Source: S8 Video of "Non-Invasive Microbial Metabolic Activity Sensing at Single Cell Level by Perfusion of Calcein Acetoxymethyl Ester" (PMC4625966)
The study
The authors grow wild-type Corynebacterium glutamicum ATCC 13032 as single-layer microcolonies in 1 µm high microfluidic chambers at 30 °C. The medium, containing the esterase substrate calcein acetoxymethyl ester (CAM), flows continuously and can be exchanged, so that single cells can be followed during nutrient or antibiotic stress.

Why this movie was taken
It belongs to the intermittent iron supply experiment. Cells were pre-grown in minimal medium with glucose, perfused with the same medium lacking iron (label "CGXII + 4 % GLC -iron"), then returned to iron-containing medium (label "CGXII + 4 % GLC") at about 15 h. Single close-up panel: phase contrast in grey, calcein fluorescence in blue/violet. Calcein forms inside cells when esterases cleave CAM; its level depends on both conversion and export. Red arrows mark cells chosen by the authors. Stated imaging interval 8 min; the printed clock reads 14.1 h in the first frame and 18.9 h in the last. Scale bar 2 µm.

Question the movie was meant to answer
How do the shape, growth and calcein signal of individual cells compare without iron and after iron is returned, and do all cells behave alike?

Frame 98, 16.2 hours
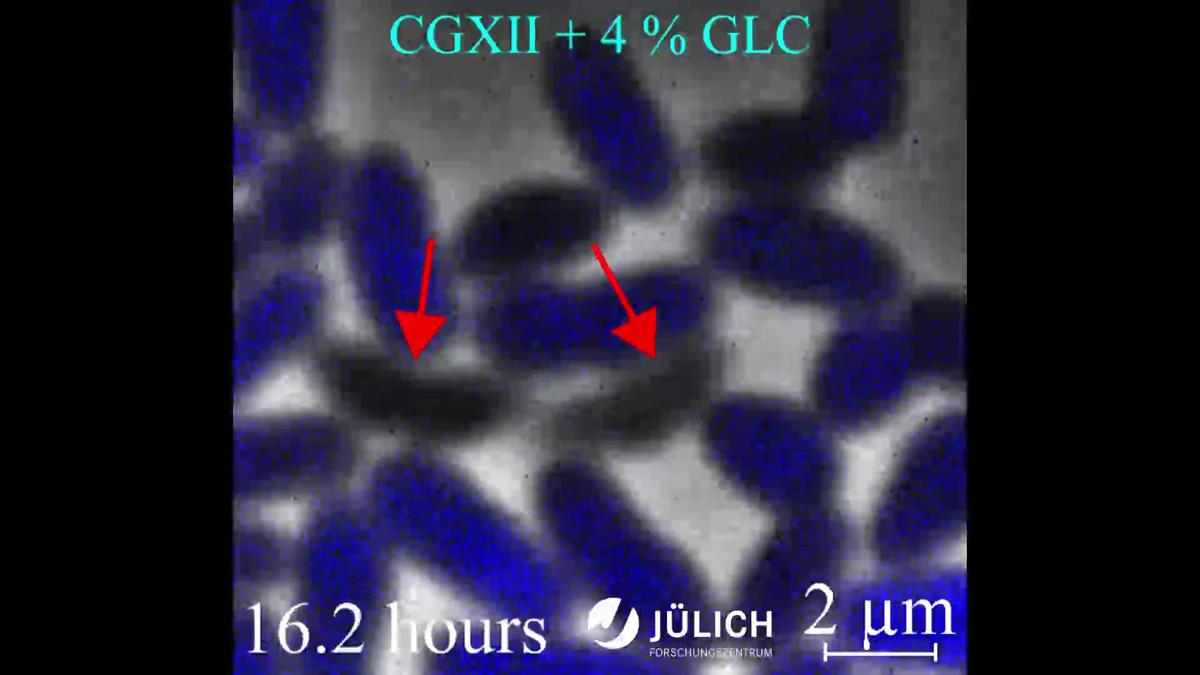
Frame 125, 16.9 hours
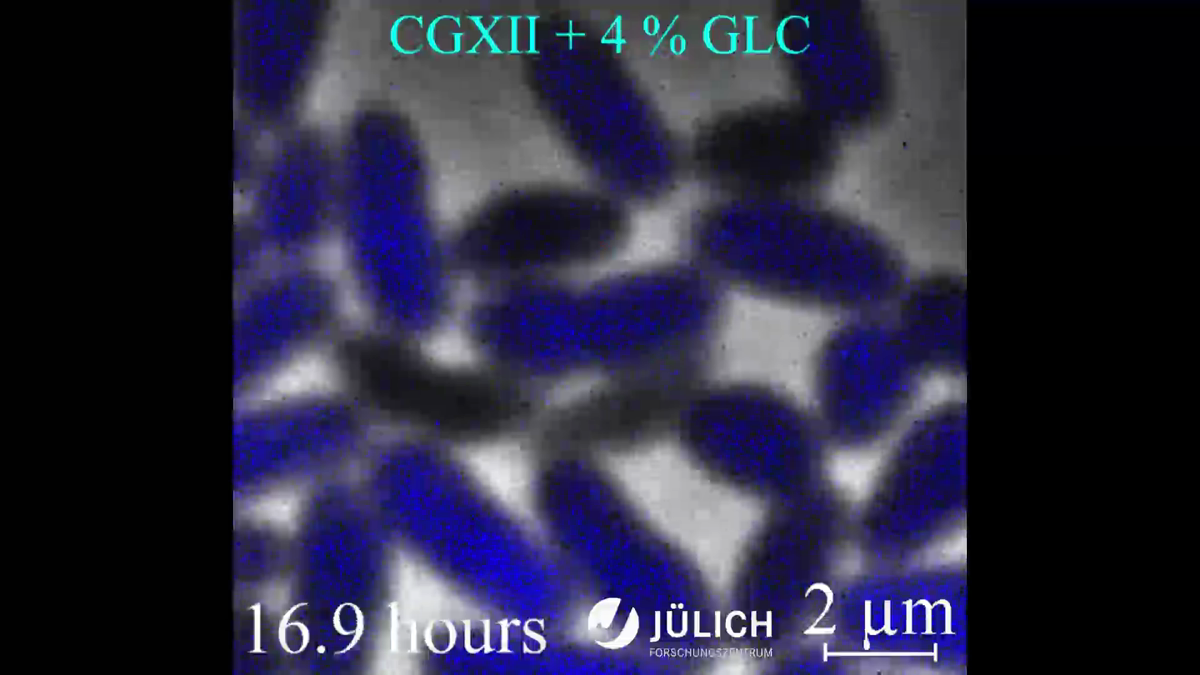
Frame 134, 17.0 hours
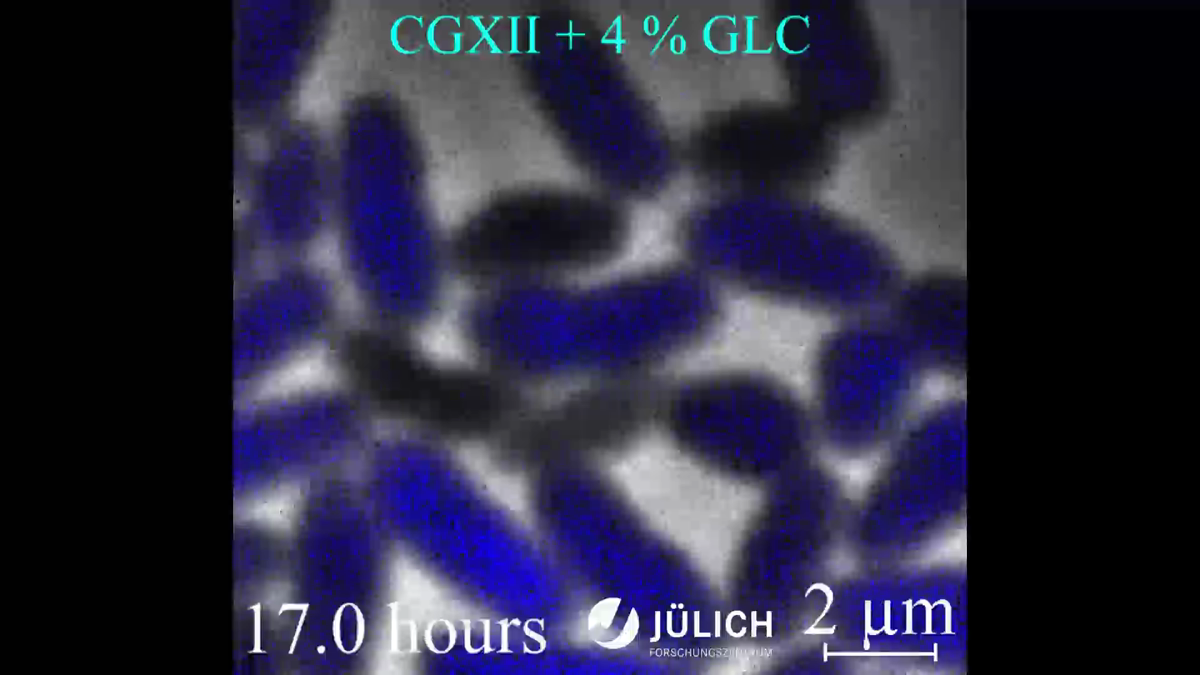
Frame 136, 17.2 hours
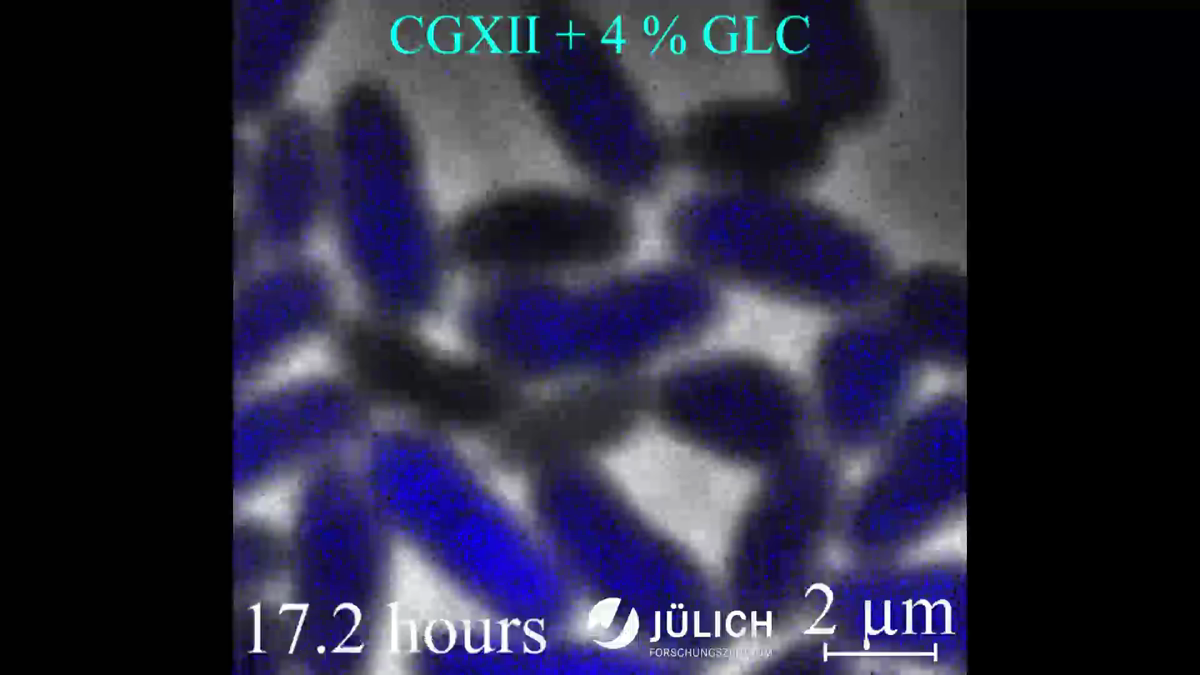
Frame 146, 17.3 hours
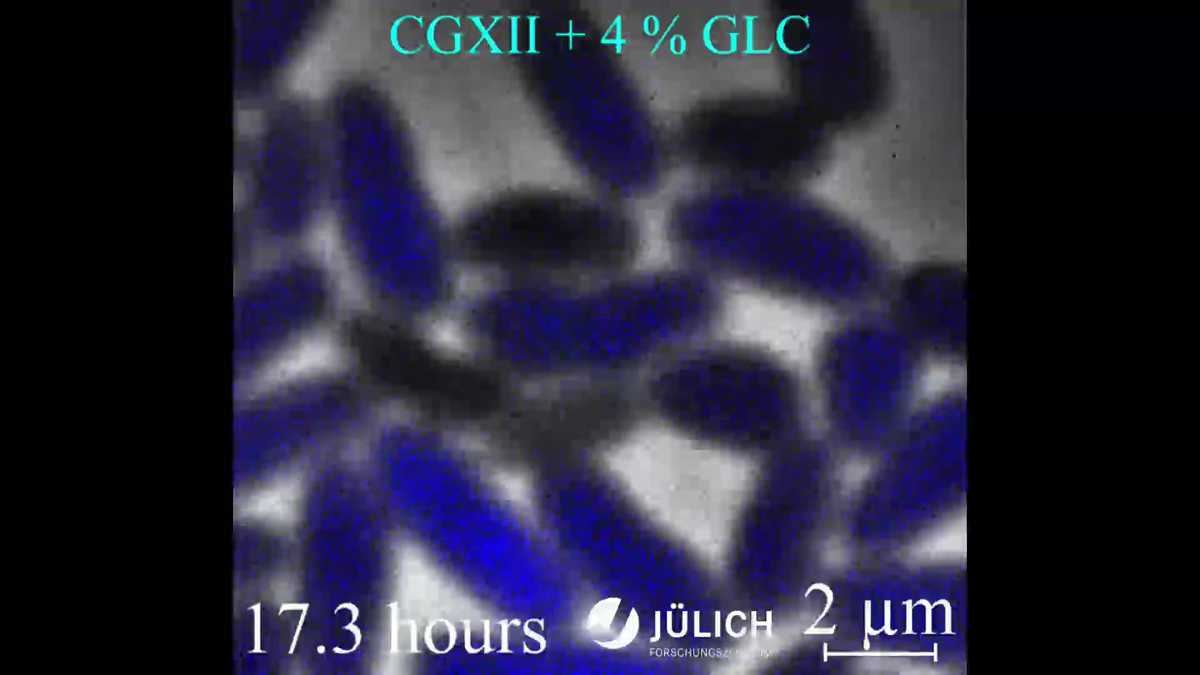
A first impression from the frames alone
One surviving cell gives a private calcein pulse, then starts to elongate as the pulse decays. From 17.4 to 17.8 h this cell brightens about threefold while most neighbours, including the formerly brightest one, dim. It stays bright to about 18.1 h, then fades as it lengthens. A shared change in CAM or exposure cannot do this. A transient loss of export (energy or membrane potential), a burst of CAM entry through a disturbed envelope, or release of a quencher could. The rise and later fall around growth onset may mark a switch from dormant to growing physiology, but that link rests on one cell.

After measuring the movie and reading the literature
A starved cell briefly brightens, then grows
After iron was returned to starved bacteria, one cell tripled its displayed dye signal in about half an hour while its neighbours faded, then dimmed as it began to lengthen; but smaller lone rises are about as frequent in a colony that was never starved, so the pulse is real without being a shown signal of waking up.

The pulse is real, in one cell. In S8 the notched cell's calcein display value goes from 50 at 17.4 h to 154 at 17.8 h, while the median of the visible cells falls from 40 to 27 and the previously brightest cell from 118 to 84. Part of the threefold figure comes from a dip at 17.4 h that other cells share; from the plateau before it the rise is twofold. The integrated signal triples, width is flat and no core pixel is saturated, so shrinkage, clipping and exposure are excluded. Length stays near 3.0-3.1 µm until 18.1 h and reaches 4.4 µm by 18.9 h, while total calcein drops 3.4-fold, more than 1.4-fold lengthening can dilute. In the colony movie S7 the same cell peaks and later appears to divide.

Two tests came out against the wider reading. First, lone rises are not special to recovery. The same detector finds them in 10 of 57 tracks in S6, 16 of 89 in S7 (the colony that contains S8) and 4 of 18 in the never-starved minimal-medium colony of S1. Displays differ and S1 is small, but nothing favours recovery. Second, timing relative to growth is weak. Cells with rises accelerate slightly more than time-matched cells (p=0.03 in S6, 8 events; p=0.10 in S7, 10 events), but neither slower growth before nor faster growth after is significant. In S8 one other cell (bottom bright) peaks and fades as it lengthens; one lengthens with almost no signal, and one fades more than an hour before it lengthens.

What is seen is therefore a large reversible fluctuation of retained dye in one cell that then grew. The cause is untested. A temporary fall in energy-dependent export is plausible because the paper shows such export and a loading half time near 10 min, but it also says iron limitation does not impair export, and a burst of CAM entry or conversion fits equally well.

The nearest known result is the source itself. Fig 7C shows the mean jump and decline after iron return. Fig 8B,E plot a non-growing cell whose calcein shoots up. Fig 9C plots many lone rises two to three hours after carbon is returned, several falling again. The group's later paper treats bright calcein as a mark of reduced metabolism. What is left as new is small: after iron return, one such bright episode ended with growth rather than dormancy. Ten or more raw traces aligned to each cell's own growth onset, with an ATP or membrane-potential reporter, would decide whether that matters.

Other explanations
1) Burst of CAM entry or esterase activity (about 0.3): fits the pixels equally well; the colony rearranges beside two collapsed cells at 17.3-17.4 h just before the rise. A gross lesion is less likely since width and dye are kept and the cell grows. 2) Quencher release or pH change (about 0.1): untested. 3) Exposure, saturation, focus or neighbour bleed (<0.03): neighbours fall, no saturated pixels. 4) Shrinkage (<0.02): integrated signal triples, width flat. 5) A dormant-to-growing switch marked by the pulse (about 0.1): 2 of the 7 S8 cells examined (notched, bottom bright) peak before or around lengthening; against it, the upper dim cell lengthens 2.3 -> 3.9 µm without a large pulse, the right neighbour fades 100 -> 32 over an hour before lengthening, some rises in S6 and S7 occur during elongation, and unstarved cells show rises too. Categories 1, 2, 5 and reduced export are not mutually exclusive, since 5 is a meaning and the others are mechanisms.

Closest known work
PMC4625966 (source, opened) is the nearest: same assay and colony, with Fig 8B and especially Fig 9C showing delayed lone calcein rises after re-supply. Difference left: the notched cell's rise ends with elongation and apparent division, in iron recovery, n=1. PMC5007472 (opened at the calcein, efflux and transient passages): same group and dye; moderate calcein in growing C. glutamicum, bright in tolerant cells of reduced metabolism; no reversible pulse in the passages read. PMC8406135 (not opened, abstract opening): E. coli heterogeneity under protonophores depends on active efflux; no calcein. PMC8517191 (not opened): single-cell regrowth of C. glutamicum after pH pulses.

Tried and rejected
Tests the claim needs. (a) Artefact checks on the pulse: done, passed. (b) Absence in unstarved cells: run on S1 CGXII, came out against recovery specificity (4 of 18). (c) Timing against growth onset: run with time-matched cells, weak and inconsistent. (d) Mechanism (ATP, membrane potential, efflux mutant, an export-independent dye): cannot be run from these movies. (e) Raw intensities: not available; S6 and S7 displays are compressed (up to 27% near-saturated pixels per cell just after iron return), so folds there are underestimates, while S1 is less compressed, so its event rate is not directly comparable. By fold >=1.2 the counts are S1 6 of 18, S6 2 of 57, S7 4 of 89; by >=1.25 relative to the colony median S1 4, S6 5, S7 10: none favours recovery. Dropped: notch as partial collapse (width flat); the raw '15 of 18 faster after the rise', which shrank against matched cells. Segmentation errors can add false rises in any movie; only 4 targets were inspected by eye. Carbon-starvation movies S11 and S12 were not opened.

